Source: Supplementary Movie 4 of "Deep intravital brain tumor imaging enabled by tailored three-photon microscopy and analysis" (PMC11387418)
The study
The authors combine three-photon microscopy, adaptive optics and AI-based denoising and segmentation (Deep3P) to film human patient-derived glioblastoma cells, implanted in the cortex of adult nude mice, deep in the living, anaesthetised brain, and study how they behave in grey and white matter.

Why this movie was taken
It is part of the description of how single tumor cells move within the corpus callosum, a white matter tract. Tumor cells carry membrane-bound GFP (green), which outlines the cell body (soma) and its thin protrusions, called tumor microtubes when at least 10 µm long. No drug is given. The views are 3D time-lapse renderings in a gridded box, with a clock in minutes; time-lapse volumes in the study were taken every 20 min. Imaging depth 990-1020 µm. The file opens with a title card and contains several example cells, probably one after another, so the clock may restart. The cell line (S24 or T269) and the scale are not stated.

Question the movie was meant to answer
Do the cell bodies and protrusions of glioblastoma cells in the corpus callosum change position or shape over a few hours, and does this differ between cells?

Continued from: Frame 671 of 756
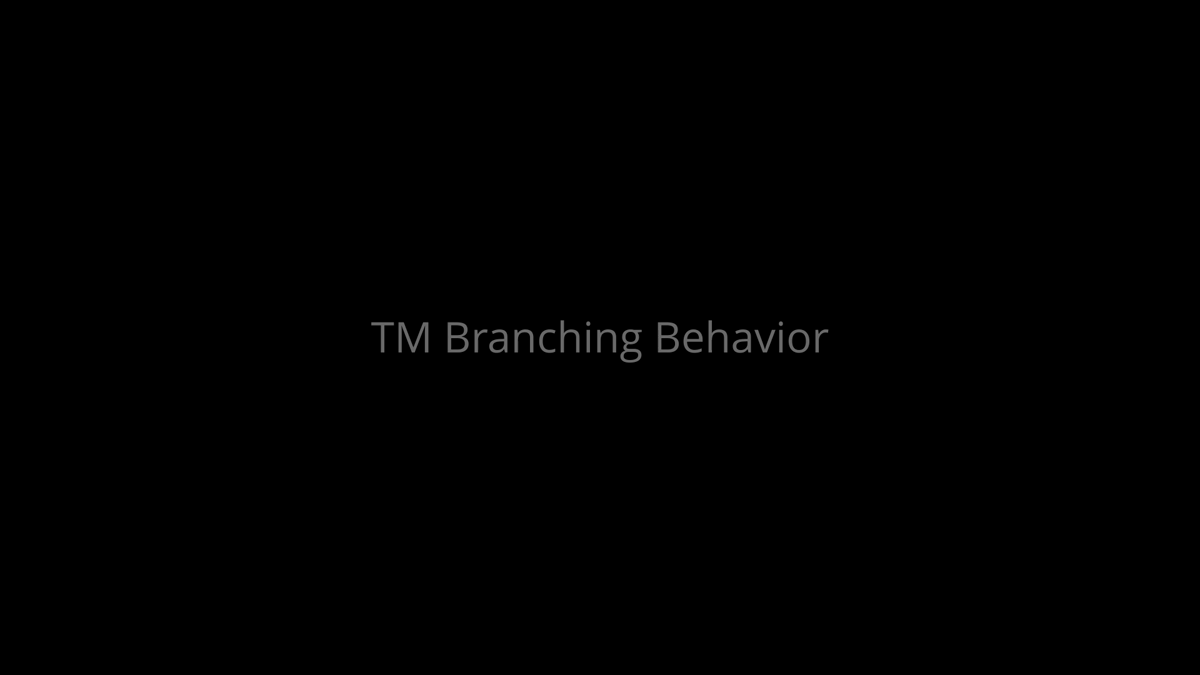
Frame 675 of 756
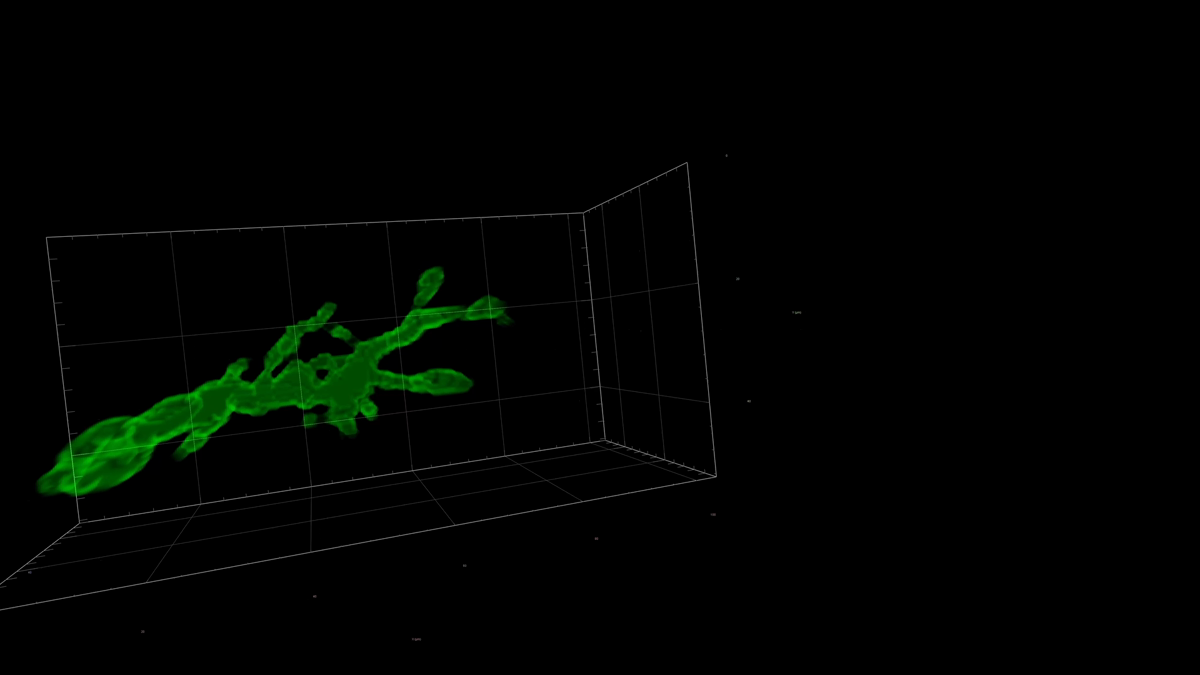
The fourth glioblastoma cell has a far more elaborate front than the other three: membrane GFP outlines an oval soma, a thick trunk and a broadened hub from which several processes spread. Two branches run forward, one probably forking near its end, while another leaves the trunk behind the hub and a shorter one points back toward the soma. If major grid steps are again 20 µm, the cell spans roughly 80 µm and the forward branches about 15-25 µm, enough to count as tumor microtubes.

Branches at the front and along the trunk suggest that the cell can explore several routes at once, probably by actin-driven outgrowth. The hub may be a reservoir of cytoplasm and membrane, and its small hole could be membrane around an unlabelled structure. Apparently detached pieces are likelier to be joined by strands too thin to segment.

No clock is running, so this is a starting posture; branch turnover and soma movement remain untested.

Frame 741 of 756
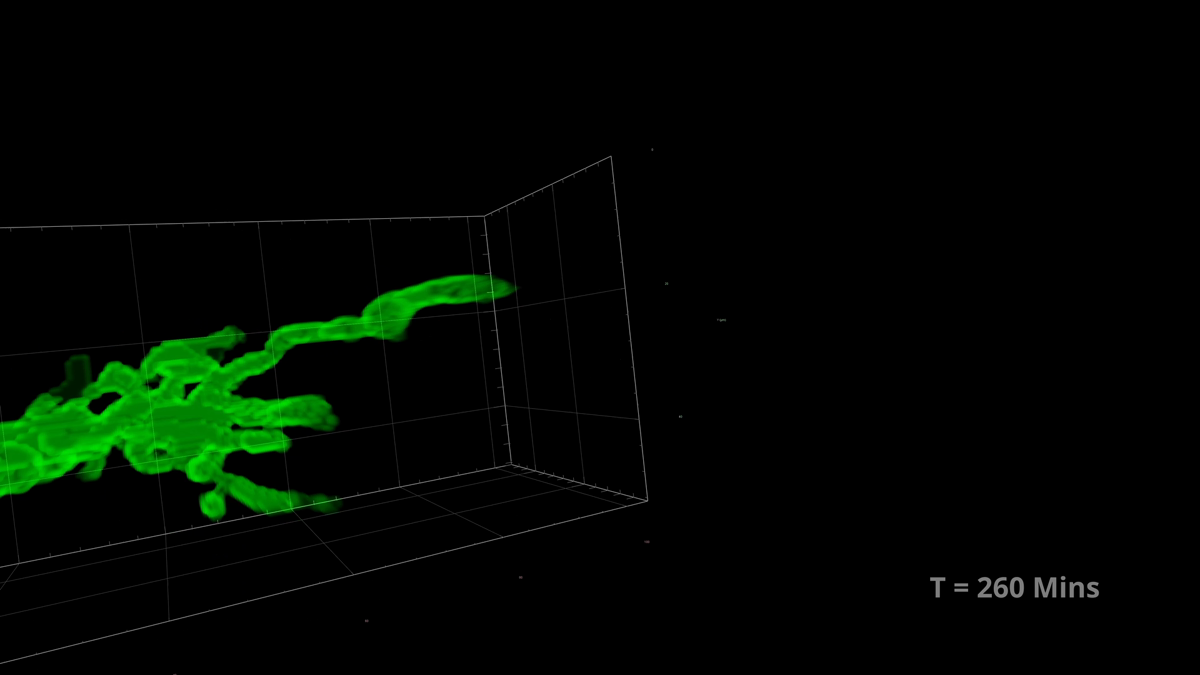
The fourth glioblastoma cell extends one microtube, then withdraws it as its neighbour extends, with the branching hub nearly stationary against the grid. The middle forward branch gains about 13 µm by 60-80 min, while the upper one hardly advances but carries a flared tip. The middle branch is already drawing back at 100 min; the flare lengthens from about 120 min and by 160 min has sent out about 14 µm of new process, leaving a kink where it stood. The middle branch meanwhile loses roughly 9 µm by 160 min and as much again by 220 min, ending a little shorter than it began.

The upper branch's original fork also resolves, one arm shrinking to a spur by 20 min and gone soon after. A lower branch reaches forward at 180-220 min, is missing at 240 min and present again at 260 min, and shorter protrusions come and go. The cell therefore keeps exploring rather than settling on one path. The branches may compete for membrane, actin or microtubules, though separate local cues would look similar.

The trunk looks thicker at 260 min, but the hub has not advanced, the rear is out of view and the cell is rendered brighter from 120 min on, so this is not yet evidence that the soma is approaching. Steering remains unproven.

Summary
Glioblastoma cells in the corpus callosum extend microtubes and, in some cases, draw their bodies along them, probably guided and confined by unlabelled fibres. Actin and microtubules probably drive extension, and actomyosin probably pulls the nucleus. Distances use the 20 µm grid.

The first cell (0-220 min) advanced process first: its rear gained about 35 µm, with a jump by 60 min, and its tip about 23 µm after reaching some 10 µm further at 200 min; the body made little progress after 160 min. The second cell (0-240 min) kept its tip anchored while its rear moved up about 35 µm, mostly before 160 min; its thick body stayed behind a narrow neck. The third cell (0-160 min) split its leading tip by 40 min. One branch shrank to a spur by 60 min and regrew by 140 min, while the other grew to about 15 µm, and rear and front each crept forward about 11-13 µm. The fourth cell (0-260 min) extended and withdrew neighbouring microtubes. When the view widens at the end, its rear and hub lie within about 2 µm of their starting grid positions, so exploration can proceed without net advance of the cell body.

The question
Yes, cell bodies and protrusions change position and shape within hours, and the cells differ; the movie shows this clearly for these four cells. The first cell relocated (frames 165-259), the second gathered its rear toward a fixed tip (329-455), the third forked and crept (529-621), and the fourth remodelled its branches around a body that stayed in place (675-755).

The movie only partly supports three separate mechanisms. The first cell's process shortened, the second cell's body barely entered its process, and the third cell's body never chose a branch. With one example per behaviour, probably chosen to illustrate it, and unlabelled nuclei, the movie cannot show how common or distinct the modes are. The fourth cell's trunk looked thicker at the end, about 10 µm against 7 µm, but brighter rendering from 120 min may contribute.

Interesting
1. The second cell's thick body stalled behind a narrow neck while its rear closed up. A tight gap may hold back the nucleus (moderately likely); weak pulling is the alternative. A nuclear label with third-harmonic imaging of myelin would show whether the nucleus sits at a constriction. Lowering lamin A/C would then be informative: it eases passage through confining channels, but lamin-null nuclei become entangled on slender, fibre-like obstacles [PMC9376816], so a shorter stall would suggest a tube-like gap and a longer one entanglement among fibres.

2. The fourth cell's middle microtube grew until 60-80 min and was drawing back by 100 min, just before the upper one began to extend at about 120 min. Branches may compete for membrane or cytoskeleton; confidence is low, from one reversal. Laser-cutting one branch should promote its neighbour if they compete, and imaging every few minutes across many cells would test whether growth and loss are linked.

3. The third cell's side hook closed into a ring from 20 to 60 min, then opened, its base staying put. It may have briefly wrapped an axon or vessel; confidence is low because segmentation could create or break a ring. Raw volumes with axon and vessel labels, followed by correlative electron microscopy, would test this.

